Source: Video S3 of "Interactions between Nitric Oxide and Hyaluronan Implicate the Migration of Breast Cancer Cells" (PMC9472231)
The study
The authors examine how nitric oxide reacts with hyaluronan (hyaluronic acid, HA), a polymer of the extracellular matrix, and how the two affect attachment and migration of triple-negative breast cancer cell lines.

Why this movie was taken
It is one of four wound healing movies of MDA-MB-231 cells (the nitric oxide donor DETA-NO, DETA-NO plus HA, HA only, untreated). This one should be HA only: 500 µg/mL of 1000 kDa HA in serum-free medium, no donor and no chemoattractant gradient. Cells were grown overnight in a 2-well silicone insert, whose removal left a cell-free gap. Single panel, greyscale, no fluorescent marker described; imaged in an IncuCyte S3 at 37 °C, 5% CO2, every 1 h for 24 h. The printed clock runs from 0d 0h 0m to 1d 0h 0m. Scale bar 800 µm; field 2.74 x 2.42 mm.

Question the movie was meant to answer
How does the gap between the cell sheets behave over time with HA alone?

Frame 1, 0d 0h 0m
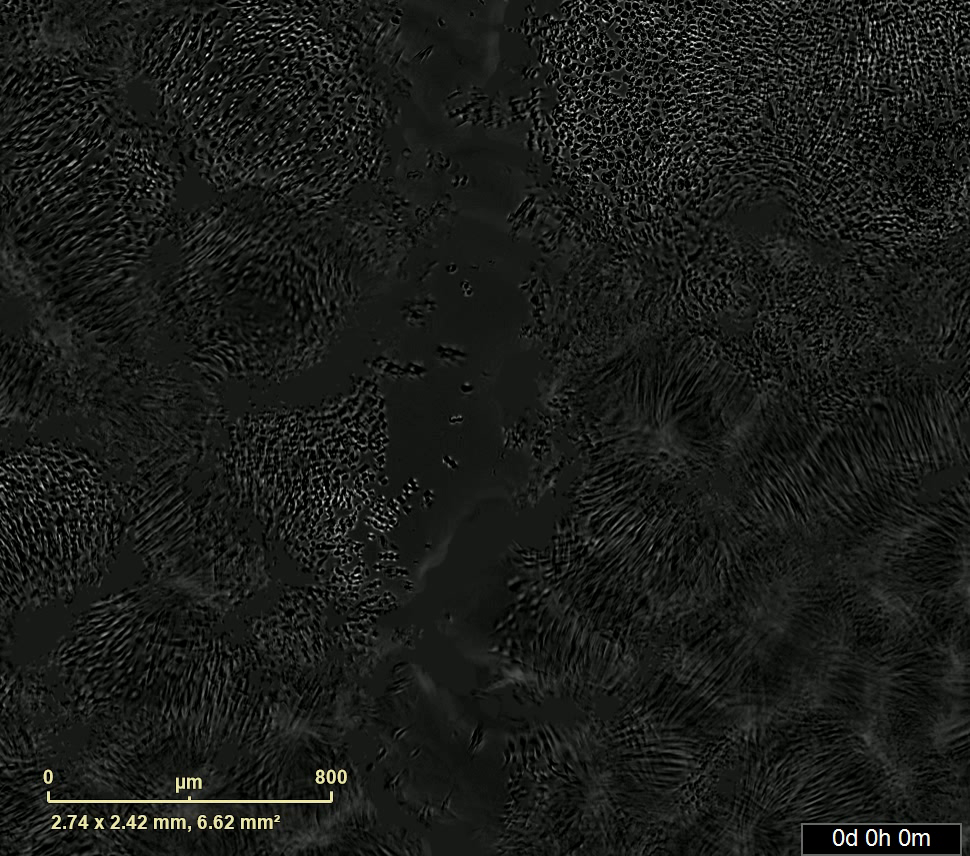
Two sheets of MDA-MB-231 breast cancer cells face each other across a strip from which the insert excluded them. Removing the insert leaves the margin cells with free space on one side and no contact to restrain them there. These mesenchymal-like cells are known to make little E-cadherin, so they usually invade a gap as loosely connected individuals, each extending actin-driven protrusions, gripping the substrate through integrins and retracting its rear. They also carry abundant CD44, the main hyaluronan receptor. Long-chain HA could therefore engage the cells and signal to them, or form a hydrated coat that weakens adhesion. The test is whether the sheets advance with dissolved HA and no gradient to direct them; in serum-free medium, migration should probably contribute more than proliferation.

At time zero the gap is open, roughly 400 µm wide at mid-height. Part of the left margin is still straight, a trace of the insert wall, while lower down it breaks into loose clusters of compact cells. A few single cells and small groups already lie in the gap, probably leaked or dislodged during insert removal, so they are not evidence of migration. Focus varies across the field, so blank patches within the sheets may not be true holes.

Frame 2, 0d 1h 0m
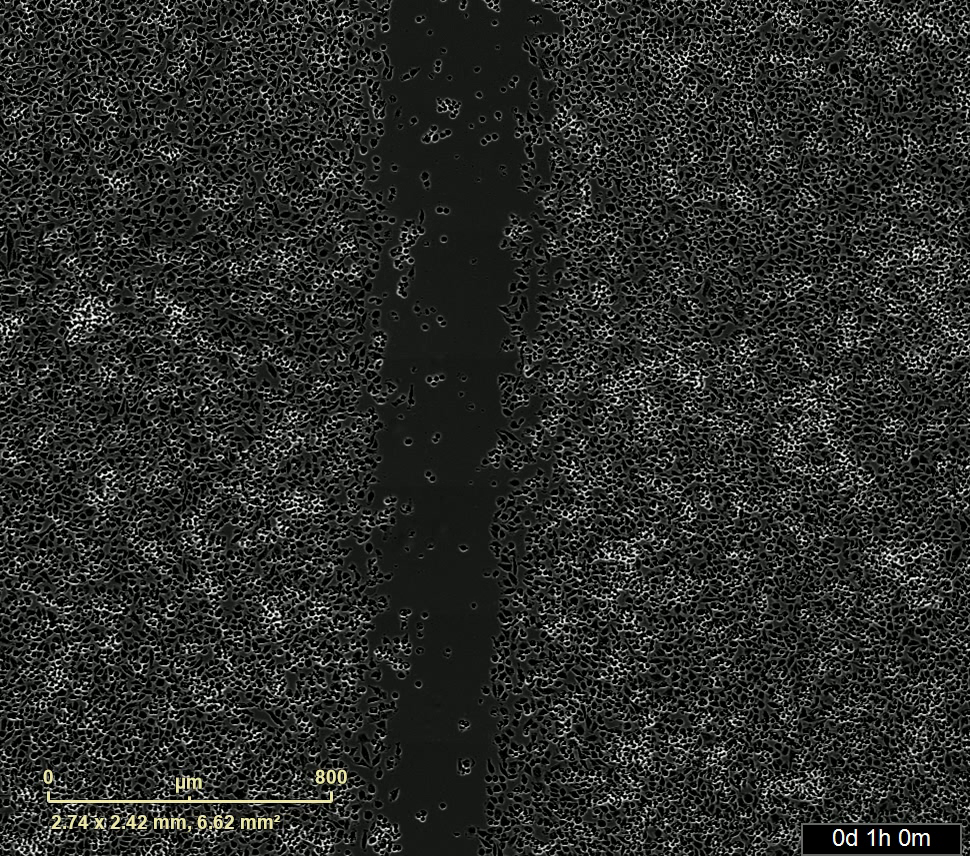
The sheets show no measurable invasion yet. The left margin at mid-height lies about where it did, and the right margin was too blurred at time zero to measure any advance. The gap, now readable along its whole length, tapers: about 385 µm between the sheets near the top, 300 µm at mid-height and 245 µm lower down. Most of the apparent change is recovered focus, and it settles an earlier doubt: the blank patches were not holes, because both sheets are nearly confluent, with brighter patches where cells are probably rounded or piled up.

Cells at both margins are looser than those behind them, and a few are spindle-shaped, so some front cells are spread and probably polarised, though this could predate insert removal. Most strays in the gap are still round, singly or in small groups, suggesting weak attachment; a few are elongated. HA could be slowing their spreading, but recent dislodgement or lack of serum would look the same. One hour probably allows these cells only about a cell length of travel, so this frame is the more reliable baseline for closure.

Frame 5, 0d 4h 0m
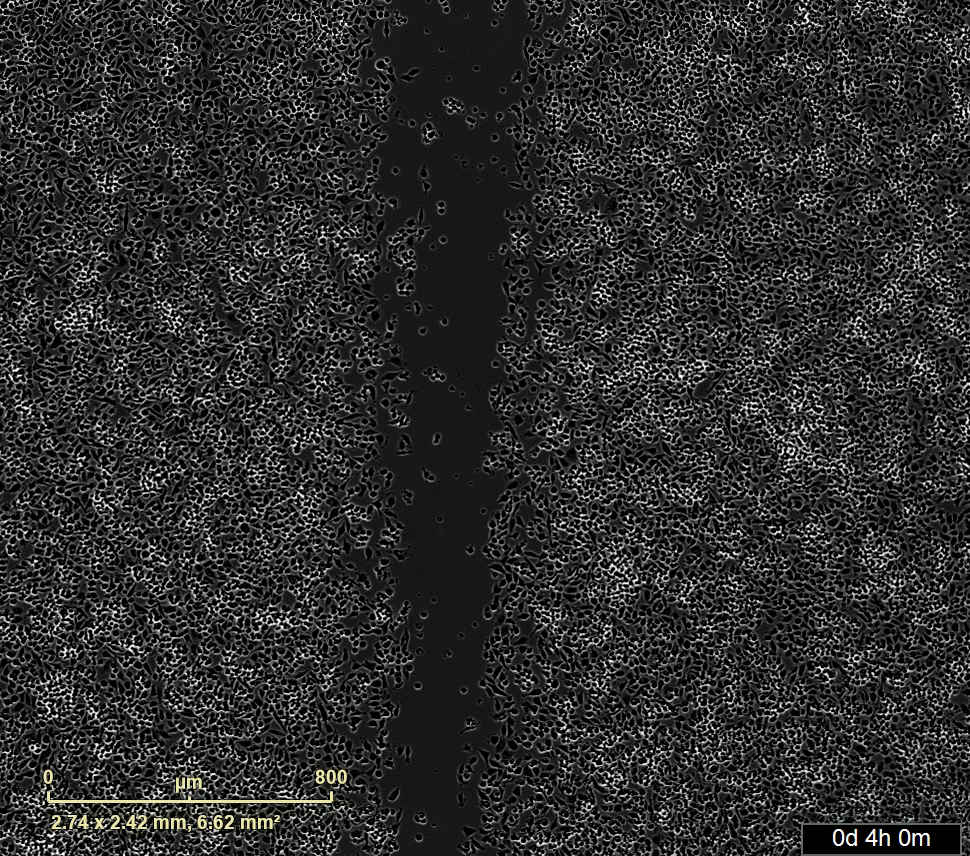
Both sheets are now creeping into the gap, so HA alone does not stop these cells from migrating. The mid-height gap has narrowed from roughly 300 to 240 µm, or about 10 µm per hour per side; averaged along most of the front it is nearer 8. Advance is uneven: near the top the right margin gains about 30 µm, while much of the left margin's progress is only apparent, because it is reaching clusters already lying beside it.

The front moves by scattering: spindle-shaped cells and small clusters lead, and spaces open between the cells behind them as the marginal zone loosens. This fits weak cell-cell adhesion, with each cell probably pulling itself forward and making room for those behind.

Most mid-gap strays remain round and near their starting places, so they contribute little; poor attachment or lack of serum could explain this. Deeper in, the sheets stay nearly confluent. Without the untreated movie, this pace cannot be attributed to HA.

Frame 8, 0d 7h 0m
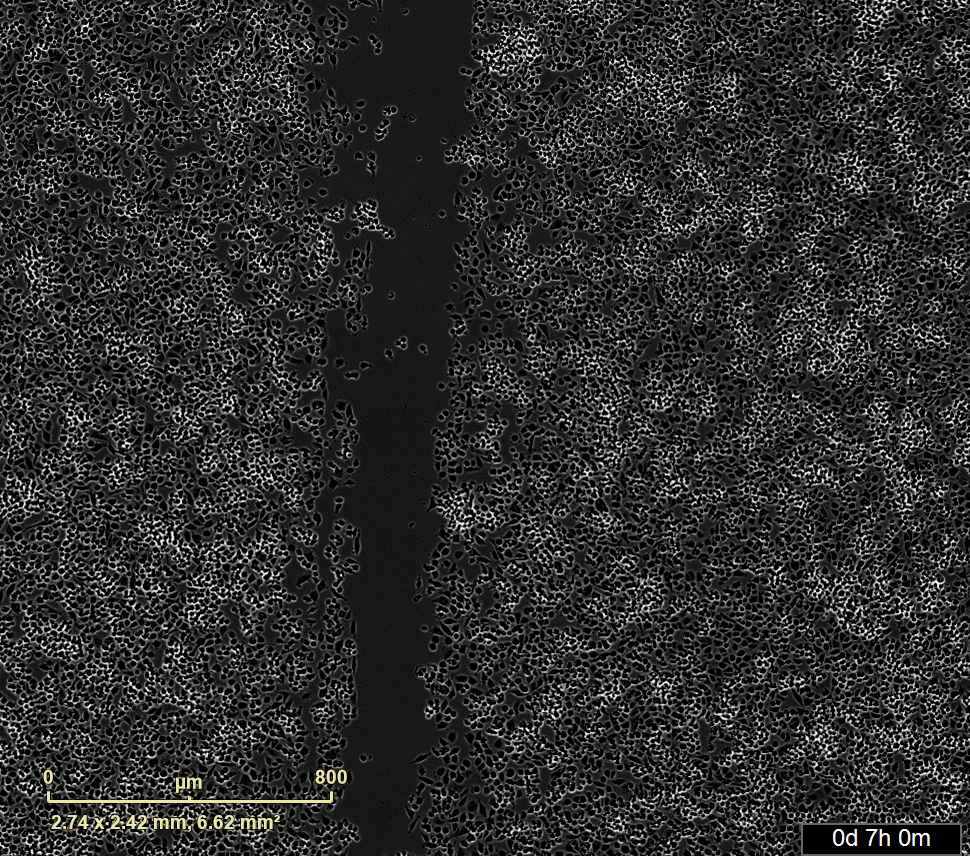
The invasion slows through hour 6, most of all on the left. Its leading cells stay along a nearly straight line, with spindle-shaped cells lying parallel to it instead of pointing into the gap; the foremost of them advance hardly at all, while cells behind catch up. Residue or a scratch from the insert could be guiding or blocking them, though nothing shows this directly. The right front creeps forward by 10 to 15 µm, leaving about 220 µm between the sheets at mid-height, so the earlier 10 µm per hour per side was not sustained.

Between hours 6 and 7 the whole field jumps, about 150 µm across the gap and 90 µm along it, which is displacement, not migration. Both sheets superimpose again once this is allowed for, so the same cells are still in view. Many strays have nevertheless vanished, new clusters lie at the left margin and dense clumps border the right one, and fewer cells are elongated. The companion wells also shift at this hour, and loose clusters appear in the gap of the untreated one, so the plate was probably handled: weakly attached cells were dislodged and resettled, and many others rounded. None of this can be credited to HA.

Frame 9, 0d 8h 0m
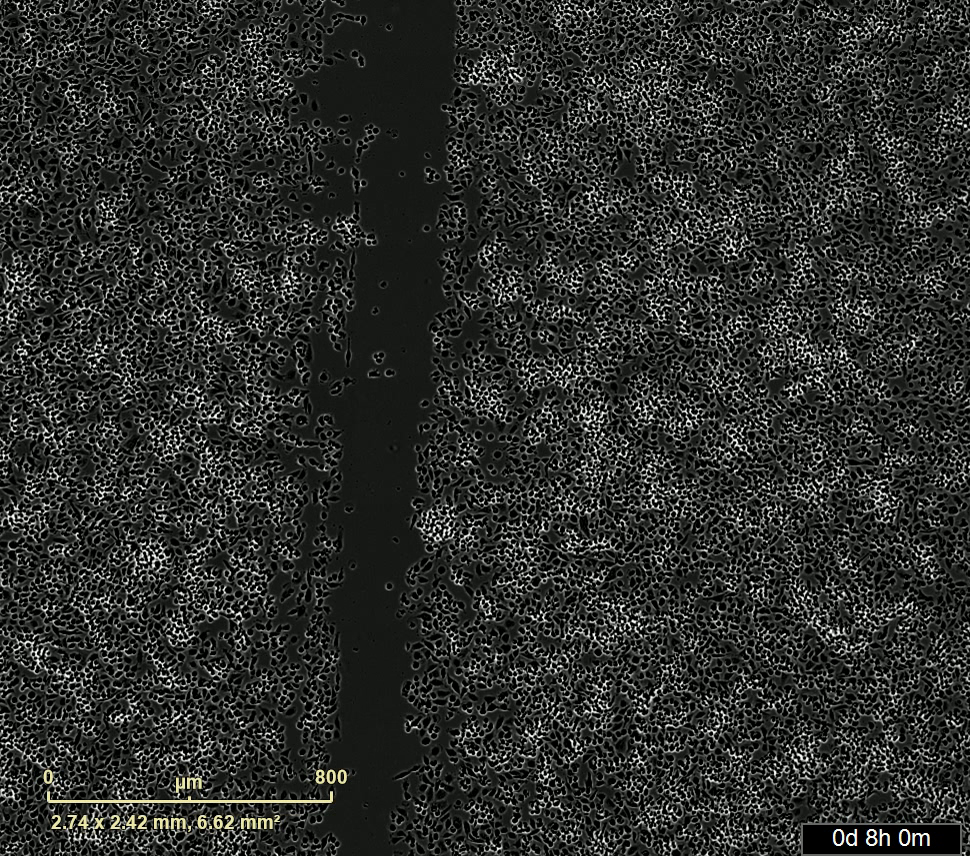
The cells are re-spreading more clearly than they are closing the gap. More of them in both sheets are elongated again, with small spaces between neighbours, after the rounder look at hour 7. This suggests that the earlier rounding was at least partly temporary, as a disturbance would produce, although focus may exaggerate the contrast. HA was probably present throughout, so its presence alone does not readily explain the reversal.

The whole field has shifted by roughly 50 µm. Allowing for that, the mid-height gap remains about 200 to 215 µm, and any narrowing lower down is only about 10 µm, near measurement error. On the left, spindle-shaped cells now form a longer file along the same straight line, extending farther toward the top. This strengthens the idea that an insert trace guides or holds them, without proving it. The right margin stays ragged, and its dense clump persists without dispersing. Mid-gap strays remain mostly round, so they still do little to bridge the sheets.

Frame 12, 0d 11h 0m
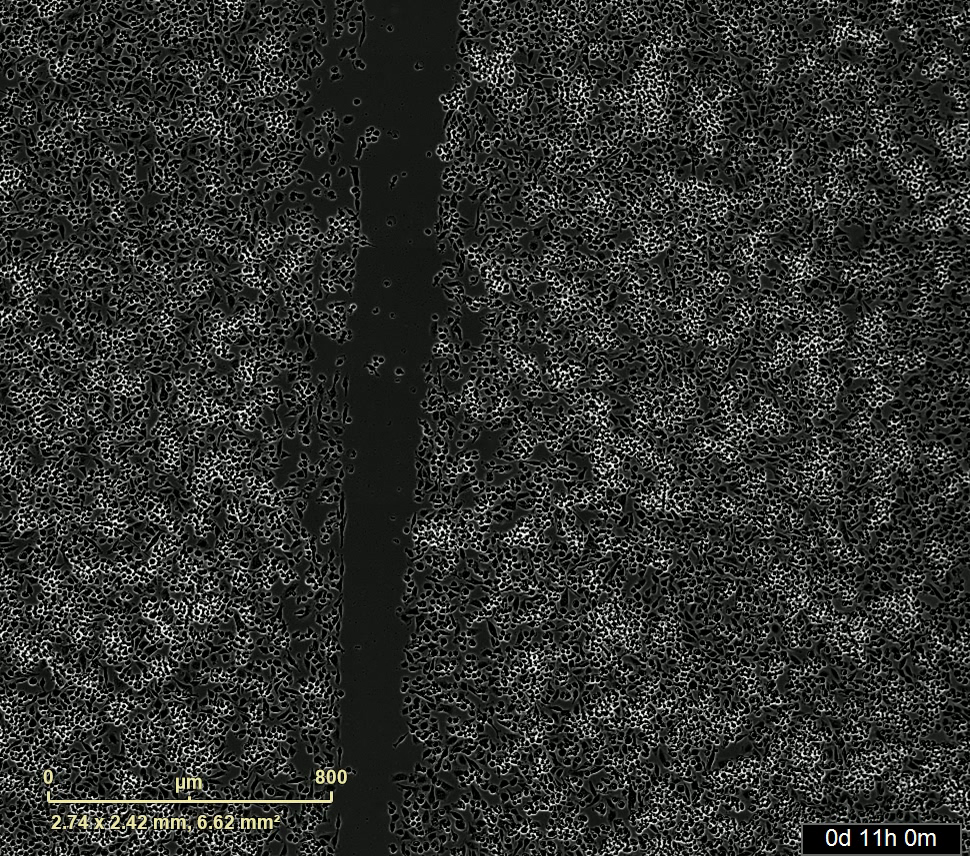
The gap keeps narrowing slowly, mainly because cells fill the recesses of each front; the foremost cells gain much less. Averaged along most of the front, the distance between the sheets falls from about 210 to 190 µm in three hours, roughly 3 to 4 µm per hour per side. The gain is largest at and below mid-height, where the lower gap goes from about 190-200 to 165 µm.

On the left, sparse areas behind the front receive more cells, while the leading spindle-shaped cells stay on the same straight line and now form a longer file along its lower half, so the margin becomes clearly smoother. This looks like cells reaching a boundary and turning along it, which strengthens the insert-trace idea. On the right, ragged indentations in the lower margin fill while its leading cells gain little. The dense clump there, which I described as not dispersing, is now broader and looser, probably as its cells spread.

Within the sheets, small openings and crowded patches shift from hour to hour. The slow advance is therefore unlikely to reflect a general loss of motility; poor directional persistence or a local barrier fits better. The central strays stay nearly in place. None of this isolates an HA effect.

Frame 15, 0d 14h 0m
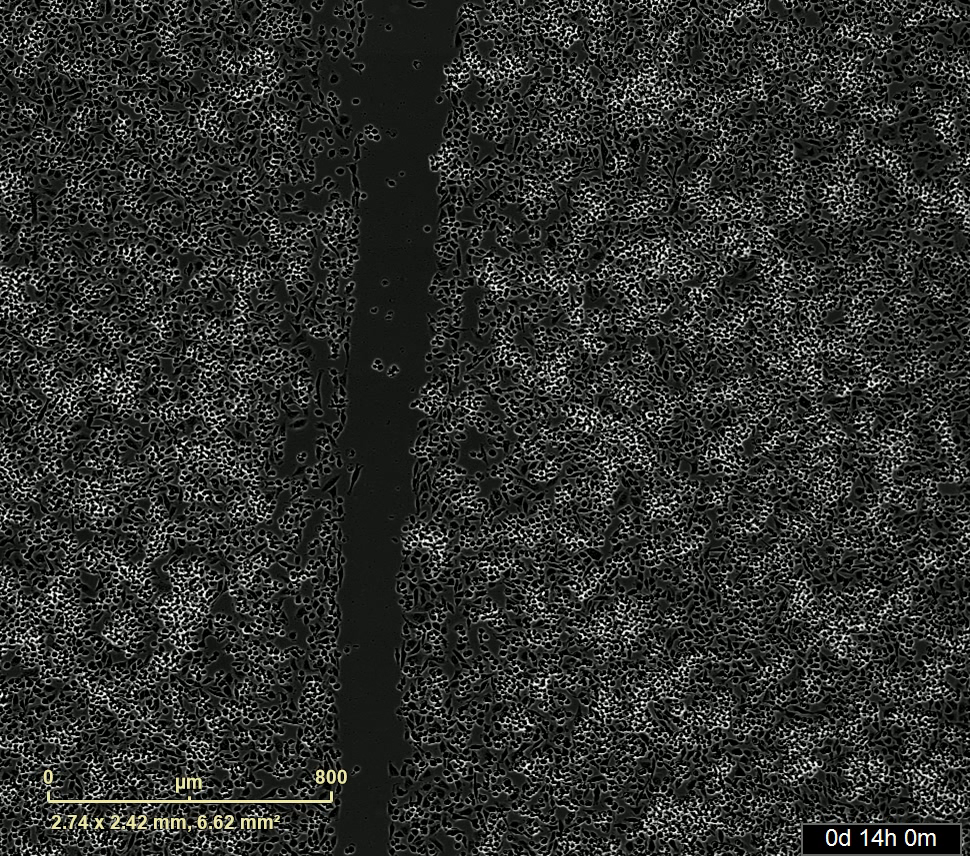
The right sheet now does nearly all of the advancing, slowly, while most of the left front is still held. Averaged along most of the front, the gap narrows by about 12 µm, to roughly 180 µm, and lower down from about 165 to 157 µm. The right margin gains about 10 µm, or 3 to 4 µm per hour; the left gains almost none.

On the left, cells keep filling sparse ground behind the line near the top. Near mid-height, one spindle-shaped cell angles across the line at hour 13, and by hour 14 a spindle lies wholly beyond it in the gap, probably the same cell. The line therefore seems to guide or hinder cells rather than block them absolutely. Some right-margin cells also lie parallel to their smoother edge; this could reflect a second insert trace or ordinary edge alignment, which weakens the case for a barrier peculiar to the left.

Inside the sheets, openings form and fill without net thinning, so motility persists but much of it is probably undirected. Central strays barely move.

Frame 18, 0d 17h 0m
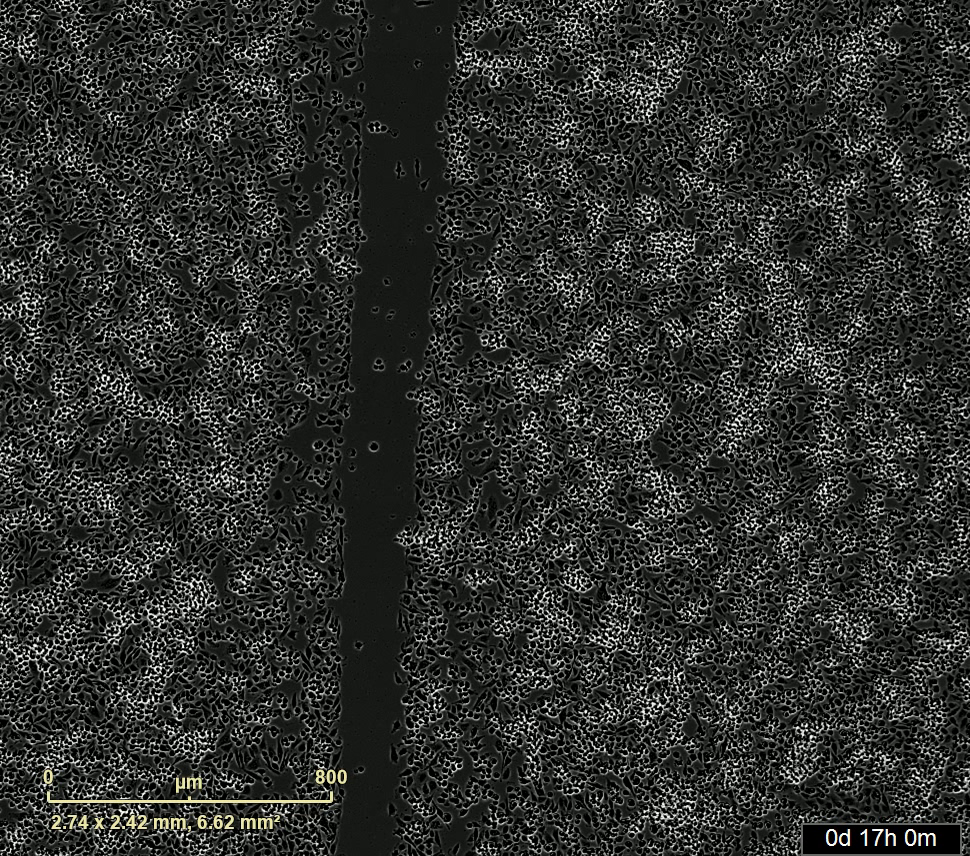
Closure has now essentially stopped on both sides, even though the cells are still moving. The mid-height gap stays at about 175 to 200 µm and the lower gap at about 155 to 170 µm, so the right sheet's slow advance was not sustained. Near the top, a right-margin clump that bulged into the gap has flattened back, while another lower down pokes slightly farther out: local gains and losses cancel.

The spindle that had crossed the left line does not appear to return. A compact cell lies in its place at hour 15, and by hours 16 and 17 a bright round cell sits about 80 to 90 µm beyond the line. It is probably the same cell, which rounded up for division or lost its grip. Crossing is thus possible, but it has released a single cell, not opened a path that others follow.

Some strays become more active. In the upper gap a few are now elongated, and near mid-height members of a small group move apart by tens of micrometres. The gap floor can therefore support some spreading and migration, at least locally. Crowded patches and openings keep rearranging within the sheets and behind both edges, again suggesting that the limit is weak outward persistence or an edge constraint, not lost motility.

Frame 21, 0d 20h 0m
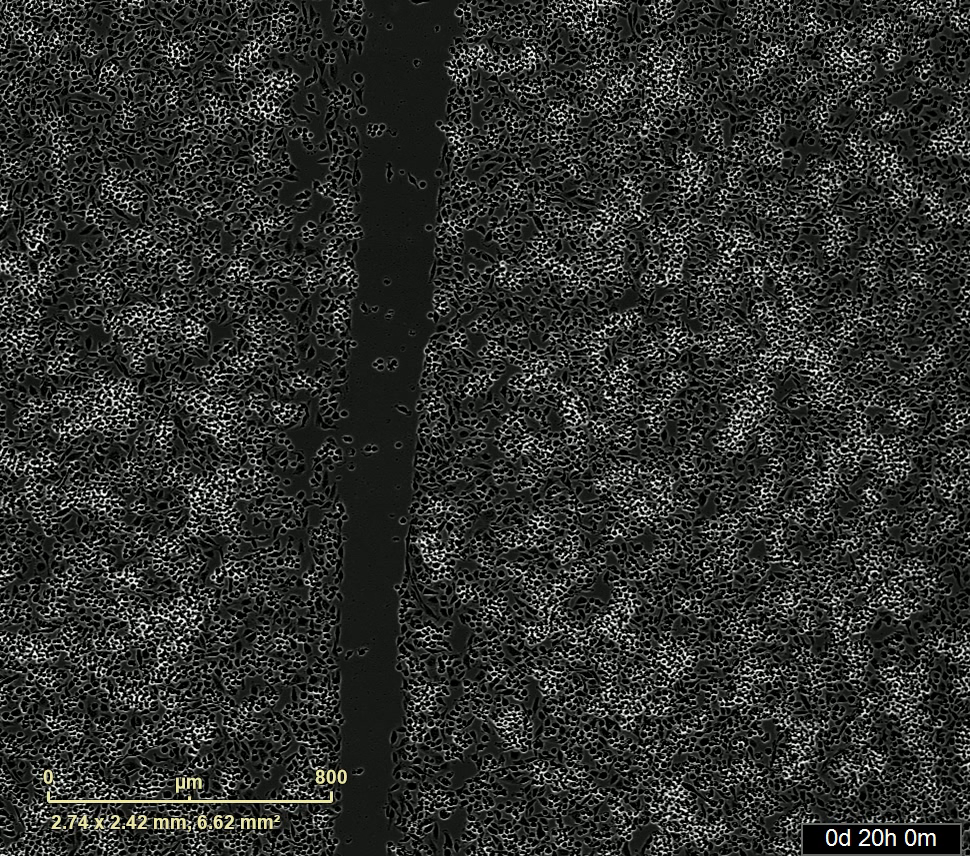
The sheets still do not close the gap, which remains about 175 to 195 µm at mid-height and 150 to 155 µm lower down, little different from hour 17. The right clump that poked outward is back behind the margin by hour 18. Much of that edge is now as straight as the left, with long spindle-shaped cells beside it. Matching straight edges weaken the idea of a barrier peculiar to the left. An insert trace on each side, or ordinary alignment of cells along a free edge, would fit better.

The strays change more. The bright round cell at mid-gap, probably the one that crossed the left line, stays round through hour 18; at hour 19 a lobed, spread pair occupies its place, and it is a close pair at hour 20. This suggests mitotic rounding and division within the gap, though at least two hours of rounding is long for mitosis and a neighbour could have joined it. Two elongated cells now lie in the gap near the right margin, possibly individual escapees. The small group that had spread apart draws back together, showing motility without lasting direction. Crowded patches keep rearranging inside the sheets.

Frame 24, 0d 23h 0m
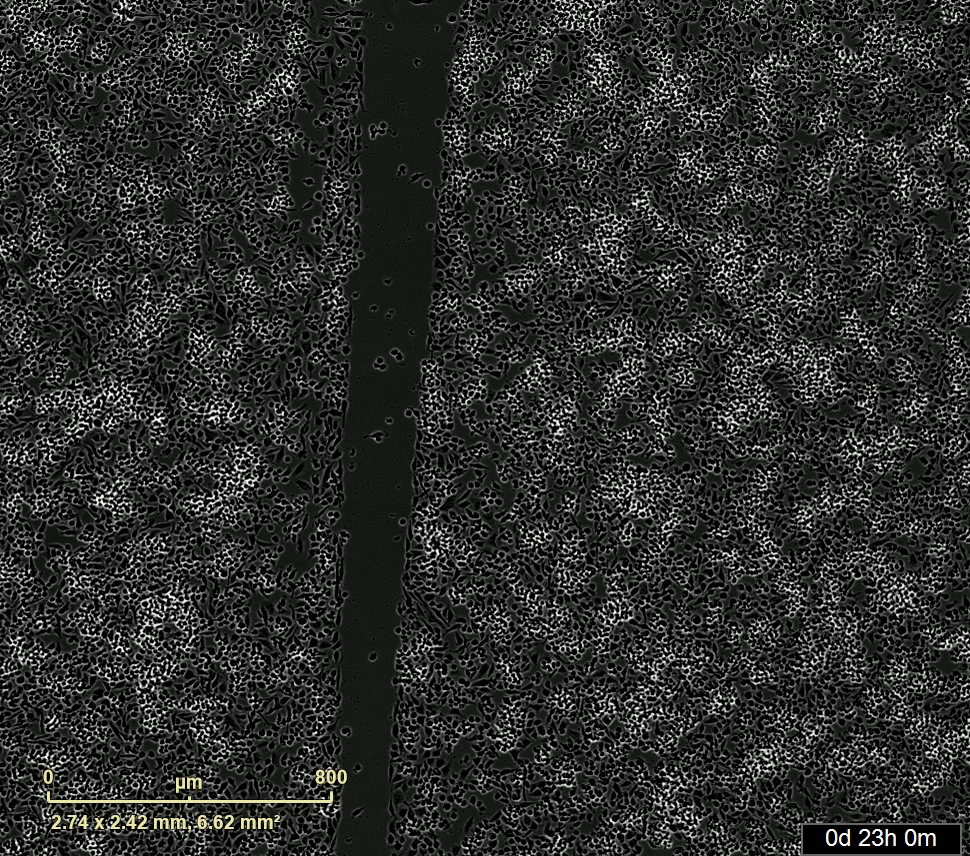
The sheets remain stalled: the gap is still about 195 µm at mid-height and 155 to 165 µm lower down, unchanged within error. The limit still looks like poor outward persistence or a constraint at the edge. On the left, cells fill much of the open ground just behind the front near mid-height, and a denser band of cells, many lying parallel to the line, now lines parts of it. They accumulate there without crossing, so local crowding alone is not enough to drive them into the gap.

The strays remain motile but undirected. The mid-height group spreads apart again by roughly 40 µm, while an elongated stray lower down shifts inward and rounds up. One possible escapee on the right is now compact and beside the margin, so it founded no advance. The suspected daughter pair is no longer clearly two separate cells, leaving my division reading unproven. Within the sheets, openings and crowded patches keep exchanging places. This stall is compatible with HA, but cannot be attributed to it without the untreated movie.

